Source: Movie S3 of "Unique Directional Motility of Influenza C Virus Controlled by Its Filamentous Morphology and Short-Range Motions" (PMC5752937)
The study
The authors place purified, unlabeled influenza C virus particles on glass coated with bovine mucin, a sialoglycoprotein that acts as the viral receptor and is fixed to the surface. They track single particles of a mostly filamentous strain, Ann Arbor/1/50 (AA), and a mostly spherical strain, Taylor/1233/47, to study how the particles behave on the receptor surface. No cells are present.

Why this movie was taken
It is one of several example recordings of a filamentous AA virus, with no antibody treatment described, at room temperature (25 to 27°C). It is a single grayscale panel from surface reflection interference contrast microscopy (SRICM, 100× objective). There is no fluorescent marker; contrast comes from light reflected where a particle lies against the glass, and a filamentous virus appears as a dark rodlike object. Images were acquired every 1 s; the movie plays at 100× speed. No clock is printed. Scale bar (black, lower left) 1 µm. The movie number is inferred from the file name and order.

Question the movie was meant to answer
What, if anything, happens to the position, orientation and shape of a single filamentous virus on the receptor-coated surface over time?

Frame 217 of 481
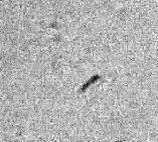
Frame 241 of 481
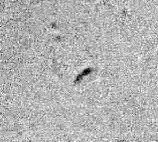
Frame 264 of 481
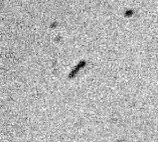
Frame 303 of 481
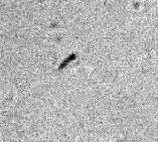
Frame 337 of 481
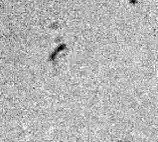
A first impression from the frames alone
The blinking compact particle seems to bob on a tether rather than leave and return. Seen: it alternates between strongly dark (234, 261-264, 289, 371-376, 405) and faint, mixed pale-dark or ring-like (206, 220, 241-247, 303, 391). Faint remnants at 241-247, and possibly 426, lie close to the neighbouring dark positions. Over about 200 s it wanders within roughly 1 µm. Established: a free particle of virus size in water diffuses across micrometres within a second or so, so repeated return to nearly the same place over tens of seconds is unlikely. Inference: one particle probably stays attached by a few bonds, a long mucin chain or one end of an upright filament, changing height while its anchor creeps. This revises the notes' reading of repeated approach and loss. It would be a weak-contact mode of motion beside the filament's flat glide, with no clear directional bias.

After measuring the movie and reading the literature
Blinking virus particle never fully leaves the surface
One small particle that seems to vanish and come back six times on a receptor-coated surface leaves a faint mark in all six gaps, so it most likely stays attached and changes how closely it touches the surface.

Influenza particles hold to a receptor surface by many weak bonds, and in this microscopy only the part close to the glass looks strongly dark. So when one compact particle near the top right vanishes, has it left?

Untested first: nothing here measures its height, its identity or motion within an exposure. What follows rests on one particle in one movie.

It lands fully dark at frame 197 on a site blank until then and shows seven dark episodes separated by six gaps of 7-26 s. All six gaps carry a weak signal: 104 of 107 gap frames exceed the 99th percentile of edge-matched blank sites and of the same site before arrival. The signal fades after frame 435 and is gone by 446. Each return lies 0.10-0.21 µm from the last dark position. A static spot and the filament do not change with it, and sites it vacated keep no dark ghost, so refocusing and compression are poor explanations. One continuously present particle is therefore very likely.

How it stays is less certain. In frames 237-260 and 414-425 the faint state is a dark lobe beside a bright one with a fixed shape. Calibrated against added jitter, its lateral wander there is about 22 nm and below 43 nm. This fits a particle lifted or tilted on a small foothold. However, the pattern is poorly defined in other gaps, some fadings are graded over 3-5 s, and a short, fast tether would average to the same still image. The first reader was right that the particle stays; the tether is neither shown nor excluded. A short upright rod also remains possible.

Repeats are only suggestive. Candidates occur in 4 of 5 other movies (S1 before antibody, S6, S7, S8; none in S4), but against blank sites only 5 of 10 gaps kept signal in at least half their frames, and neighbours contaminate some.

The source paper already describes the principle: filaments stand, flap and lie down while remaining traceable, with smaller images meaning less adhesion. Its spherical particles appear only as EM images and lateral tracks, and this particle is not mentioned. Influenza A studies propose loose and tight attachment and permanent association while rolling. What is left is a single-particle example in a compact particle with longer, repeated gaps: a new case of a known kind. Its practical lesson is that tracking by darkness alone could count such switching as detachment and new binding.

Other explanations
(1) Loss and new landing of different particles: 6 of 6 gaps carry signal and none did in 196 prior frames; about 4%.
(2) Short tether (mucin chain or few bonds) with fast, small swing: not excluded, because fast motion blurs into a stable mean and exposure is unknown; about 20%.
(3) Short upright rod seen end-on, as in the paper's Figs 3C and 5: dark spot is 4-5 px (about 0.2 µm) and never elongates beyond about 5.5 px or lies flat in 7 of 7 dark episodes, so a filament over 0.5 µm is unlikely, a shorter rod is not; about 15%.
(4) Focus drift or codec ghost: neighbours unchanged, vacated sites leave no ghost; under 2%.
(5) Unlabelled debris instead of a virion: orthogonal to the above and cannot be tested.

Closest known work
NEAREST: PMC5752937 (source, opened): same assay; filaments stand, flap and lie down while anchored. Left as new: a compact particle, not seen lying flat, doing six dark-faint cycles with 7-26 s gaps, versus 'several seconds' at filament turns.
PMC5366856 (opened, passages): influenza A on fetuin; loosely attached virus hit by water molecules, then tightly bound again; cites SV40 'tumbling' and 'rocking'. Same idea; no height-sensitive record in the passages read.
PMC6107293 (opened, passages): influenza A stays permanently associated while rolling rather than repeatedly leaving. Same conclusion from ensemble biolayer interferometry.
PMC10214370 (opened, passages): influenza motility on receptor gradients, lateral tracks.
PMC6516830 (opened, passages): filament ratchet motion.
PMC3828148 (abstract only): SV40 multivalent binding.

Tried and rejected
A check's blank-site control was invalid (sites crossed by the moving filament); its 'fraction above threshold = 0' results and its static-spot check were discarded and redone in checks. A check's cross-movie detector was dominated by filament fragments and replaced in a check. A check's site percentiles (69-90%) used random sites containing other particles and were replaced by a check's blank sites, which support only 5 of 10 candidates. My earlier argument that a tether must smear the fringe was too strong, since fast motion averages out, and was dropped. Focus change, duplicates and codec ghost were rejected. Searches on tethered-particle interference, axial virus motion and SV40 rocking gave no closer match.

